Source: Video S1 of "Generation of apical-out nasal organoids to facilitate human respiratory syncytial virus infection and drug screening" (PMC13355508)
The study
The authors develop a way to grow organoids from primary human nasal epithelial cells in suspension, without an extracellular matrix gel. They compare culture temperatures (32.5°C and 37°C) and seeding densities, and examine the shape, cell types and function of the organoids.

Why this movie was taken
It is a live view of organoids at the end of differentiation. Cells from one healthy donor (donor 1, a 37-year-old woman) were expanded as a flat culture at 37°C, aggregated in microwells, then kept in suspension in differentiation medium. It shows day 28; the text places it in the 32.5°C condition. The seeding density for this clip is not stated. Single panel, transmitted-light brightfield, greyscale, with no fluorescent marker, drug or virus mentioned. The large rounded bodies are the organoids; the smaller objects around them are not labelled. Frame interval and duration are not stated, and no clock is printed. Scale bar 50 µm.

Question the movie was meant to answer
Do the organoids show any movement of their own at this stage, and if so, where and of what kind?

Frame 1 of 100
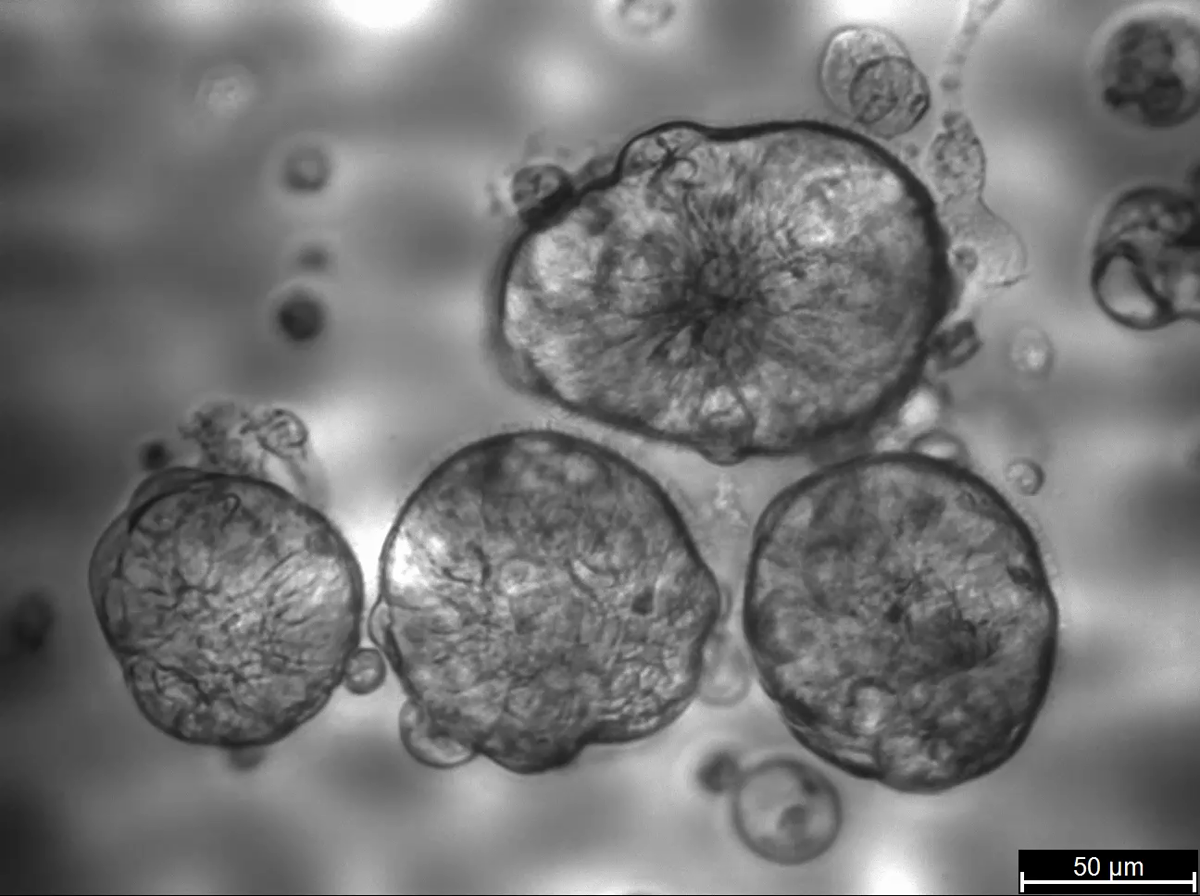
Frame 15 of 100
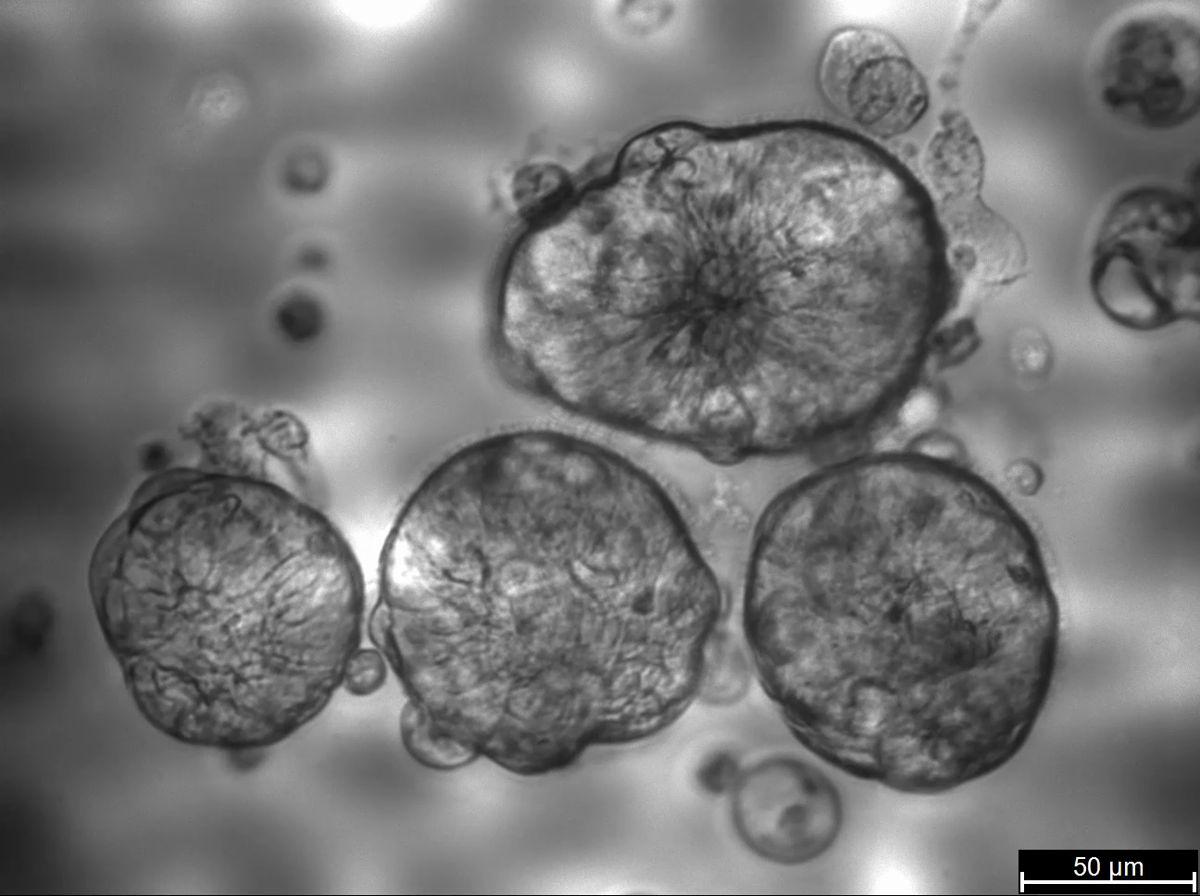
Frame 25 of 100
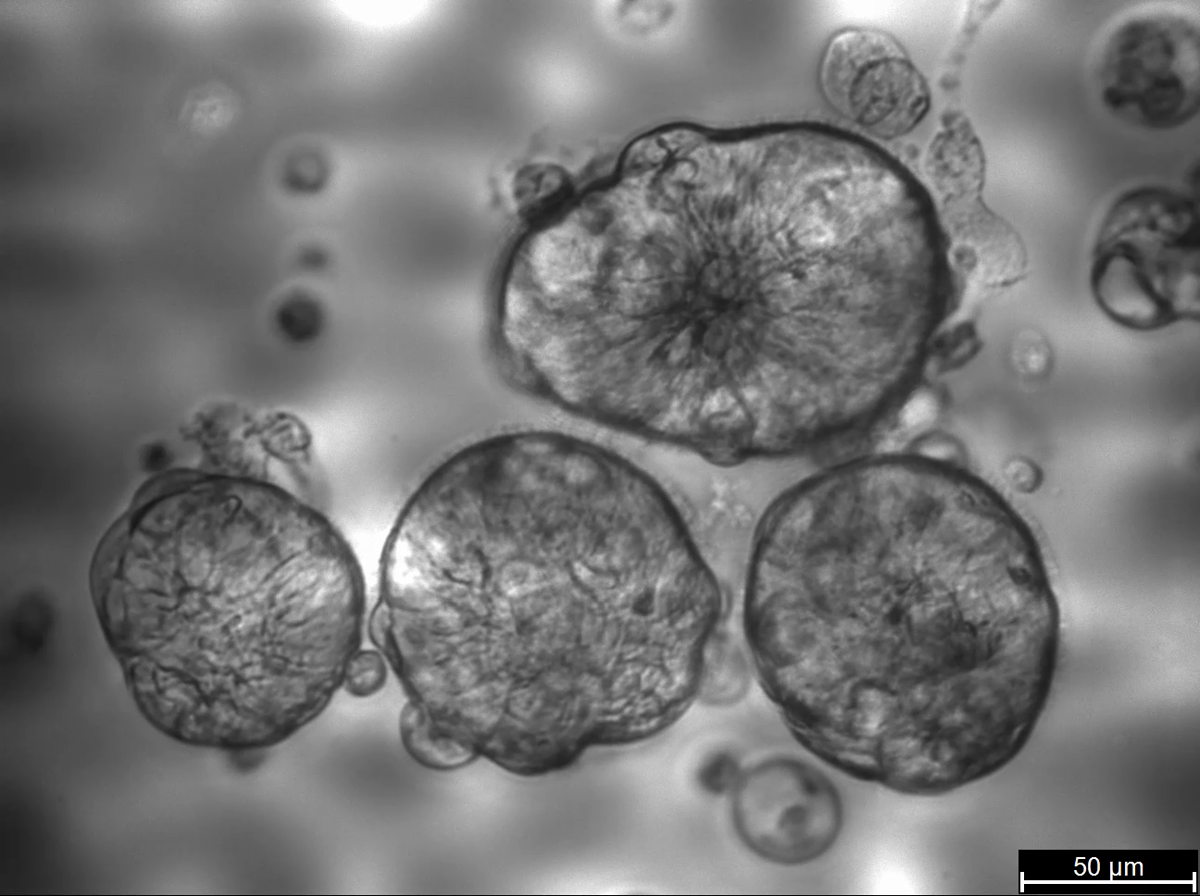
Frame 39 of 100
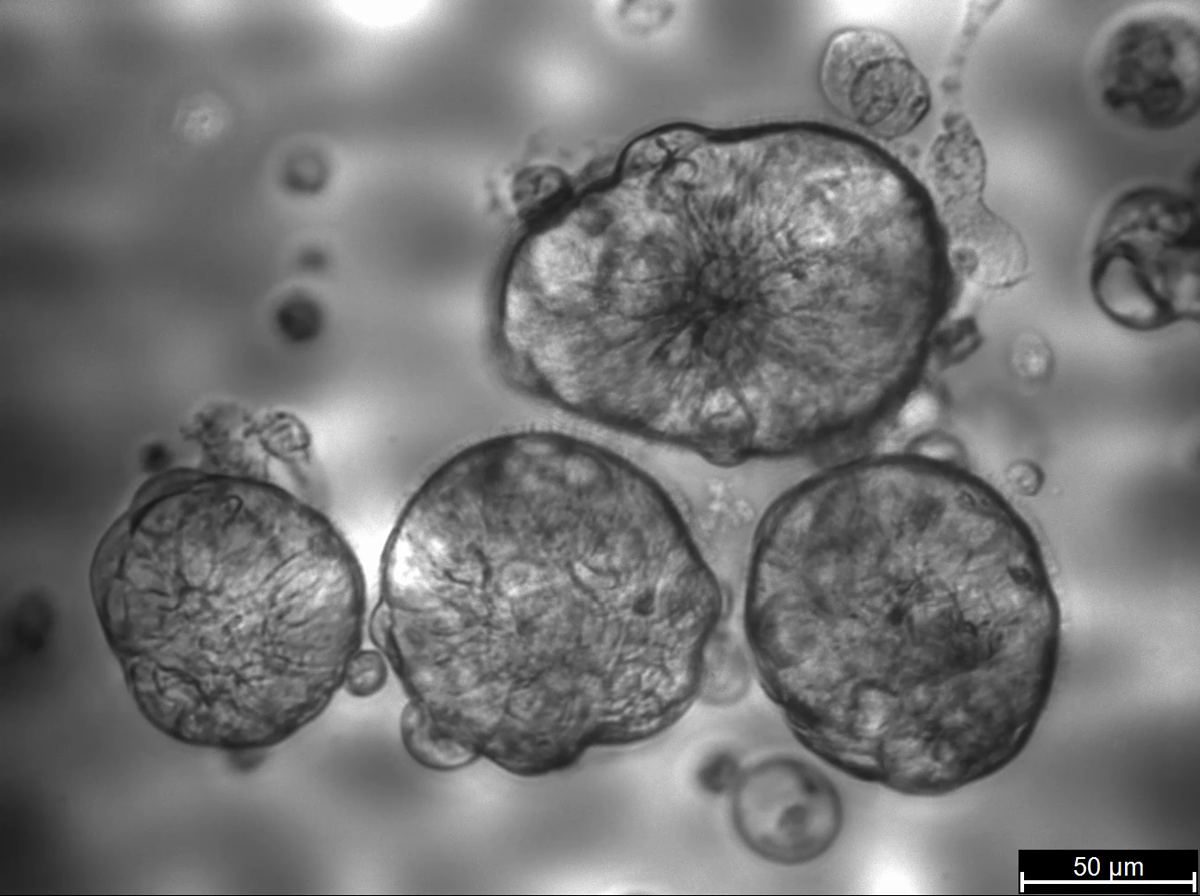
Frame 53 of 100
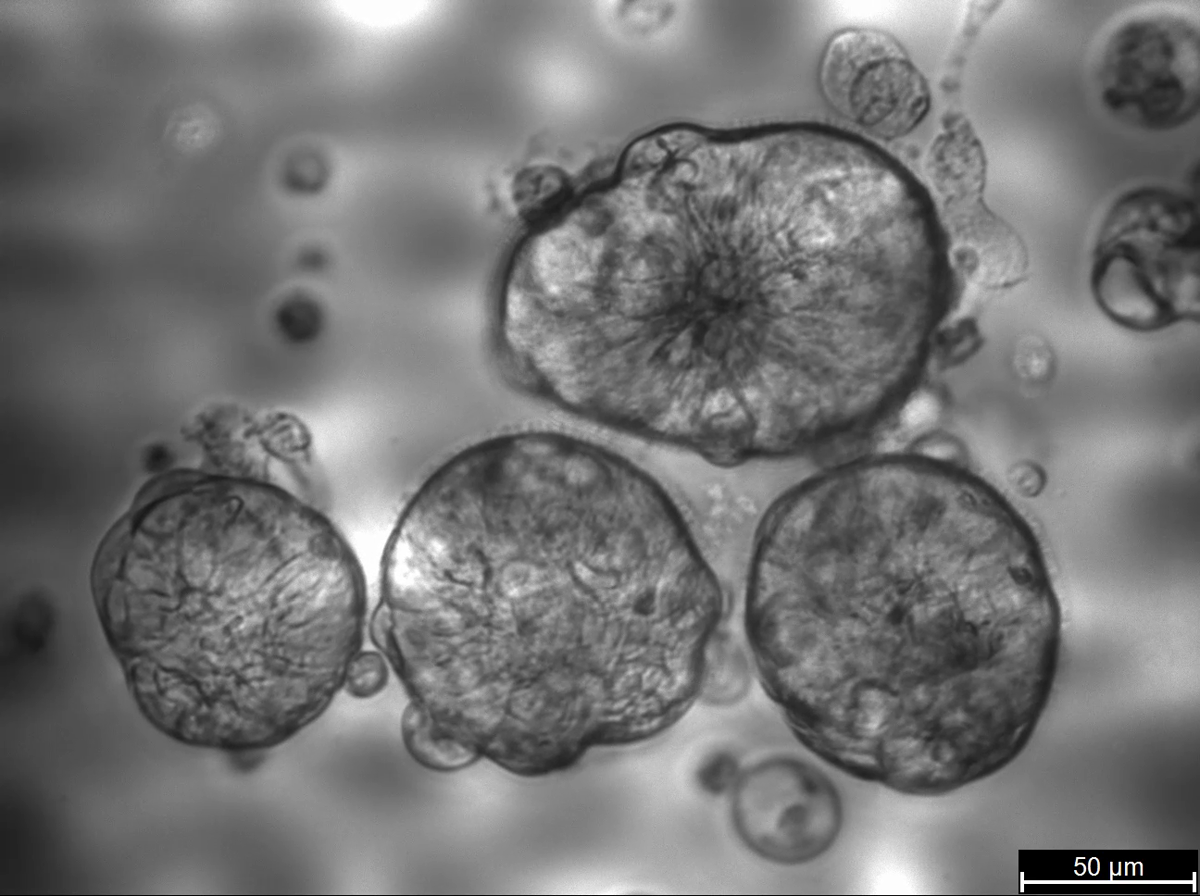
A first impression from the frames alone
Granular material slowly circulates in the gap between ciliated surfaces. Seen: grains beside the right-hand organoid move about 6 to 7 µm in total toward the largest, while grains along the middle one move a few micrometres the opposite way. Uniform convection or stage drift would not give opposite directions. Inference: facing ciliated surfaces stir a trapped vortex, and the slow turning compared with the vigorous fringe suggests that the grains are held in mucus. It would be a small model of how closely packed ciliated bodies stir rather than clear their surroundings.

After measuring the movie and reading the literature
Granular debris slowly turns between three ciliated organoids
In one gap between three lab-grown human nose organoids, a small patch of granular material makes about a sixth of a turn during the clip; the busiest cilia lie on one of the gap's three walls, but whether they cause the turning was not tested.

Airway cilia move fluid along the surface that bears them. When ciliated organoids lie together, fluid between them may be swept through or may turn in place. The first reader thought that grains in one gap circulated. In that gap, the only one of this movie with trackable grains, they do. What drives them is untested: there is no ciliary arrest, tracer, clock or second gap.

The file holds 50 distinct images, each written twice. Grains beside the right organoid rise 7.6 µm; material beside the middle organoid falls and moves along it by 6.9 µm. All four grid patches at the two sides of the gap agree with this, and dense flow shows one anticlockwise loop. Polar correlation gives about 60 degrees, with the same sign in every step at nine radii. Neither drift nor repeated frames can produce opposite motion.

The measurement has limits. The angle depends on the chosen centre (median -45.5 degrees over 70 centres), two of seven control sites were not quiet, 11 of 20 point tracks failed, and one good track by the right wall hardly moved. The turn looks roughly coherent between 3.4 and 7.7 µm radius, but a rigid fit to tracks was poor.

The mechanism is weaker than stated. Flicker is strong by one wall, the middle organoid, weaker by the right and near background by the largest, so "facing ciliated surfaces" is not shown. One driven wall could turn fluid in a corner, and material by that wall moves along it, but stroke direction is aliased. Opposite directions do not rule out bulk flow, as the first reader argued, because a current past obstacles can make an eddy. Currents do exist: a free particle in open medium travels 26.9 µm. I put one-sided ciliary drive at about 55% and a bulk-flow eddy at about 25%.

Mucus is unproven. Fluid beyond cilia moves slower than their tips anyway, and a clump of shed-cell debris would also turn together. Goblet cells are present, but the authors say mucus dissolves in the medium.

The paper uses the clip only to show beating cilia; flow was not found in the passages read, Figs 1-3, S1 or the supplement text. Its three other movies are flat cultures and cannot test the point. The nearest known result is near-rigid mucus swirls on flat bronchial cultures (PMC5799192); what is left as new is one example between organoids. Beads with and without ciliary arrest, as done on coral (PMC7200650), would decide it.

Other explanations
1. Bulk flow or convection past the cluster drives an eddy in the sheltered corner: about 25%. For: a free particle in open medium drifts 26.9 µm, about four times the grain displacement, and an object near (1034,362) moves 3-4 µm; opposite directions do not exclude an eddy. Against: six other objects moved under 1 µm, though they may rest on the plate; the current may itself be ciliary.
2. Flake touched or tethered at one edge by cilia and turned as a solid, with little fluid vortex: about 12%. For: similar angle over r = 12-27 px. Against: centre turns faster; clear fluid separates most of it from the rims.
3. Settling or tilting in depth with focus change: about 6%. For: grains sharpen during the clip, end-to-end match is low. Against: grains by both walls track continuously at NCC >=0.95.
4. Stage or organoid drift, repeated frames or codec: about 2%. Against: organoids shift <=1.3 µm and the turn is present in distinct images.

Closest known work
Nearest, PMC5799192 (opened, passages): flat human bronchial cultures; cilia drive bead and mucus swirls from about 10 µm radius to the whole chamber, mucus often turning as a rigid body, with dead cells embedded. Same: turning of debris-laden material beside airway cilia. Differs: swirls lie on one flat surface with circular beat order and were tied to cilia; here the turning is in a gap between bodies and the cause is untested. What is left as new: the inter-organoid setting, one example.
PMC12779159 (opened, passages): simulations; particles temporarily trapped in swirls above one flat ciliated surface.
PMC7200650 (opened, passages): coral ciliary vortices of 200-500 µm, absent when cilia are arrested; the control missing here.
PMC9089294 (opened, passages): parent apical-out airway organoids; cilia propel organoids; no inter-organoid flow found.
PMC7616087 (opened, passages): frog multiciliated cells as active vortices on one surface.
PMC11888266, PMC11714201 (opened by keyword): ciliated airway aggregates and organoids; no matching swirl in the passages returned.
PMC4975472 (abstract only): modelled swirling mucus in bronchial cultures.

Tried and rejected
Rigid fit to nine tracks: residual 12.6 px, so rigidity is not claimed from it. End-to-end polar match only 0.40; stepwise correlations near 0.95 used instead. Fringe kymograph for stroke or wave direction: aliased, unreadable. The control called 'R bead' in a check at (425,1035) appears to miss the object, which lies near (1034,362), so it is dropped; a check shows that object's patches moving 3-4 µm. First tracks of the upper-left particle failed; tracking back from the last image worked. Wall labels in a check were set by hand rules and are approximate where walls meet.

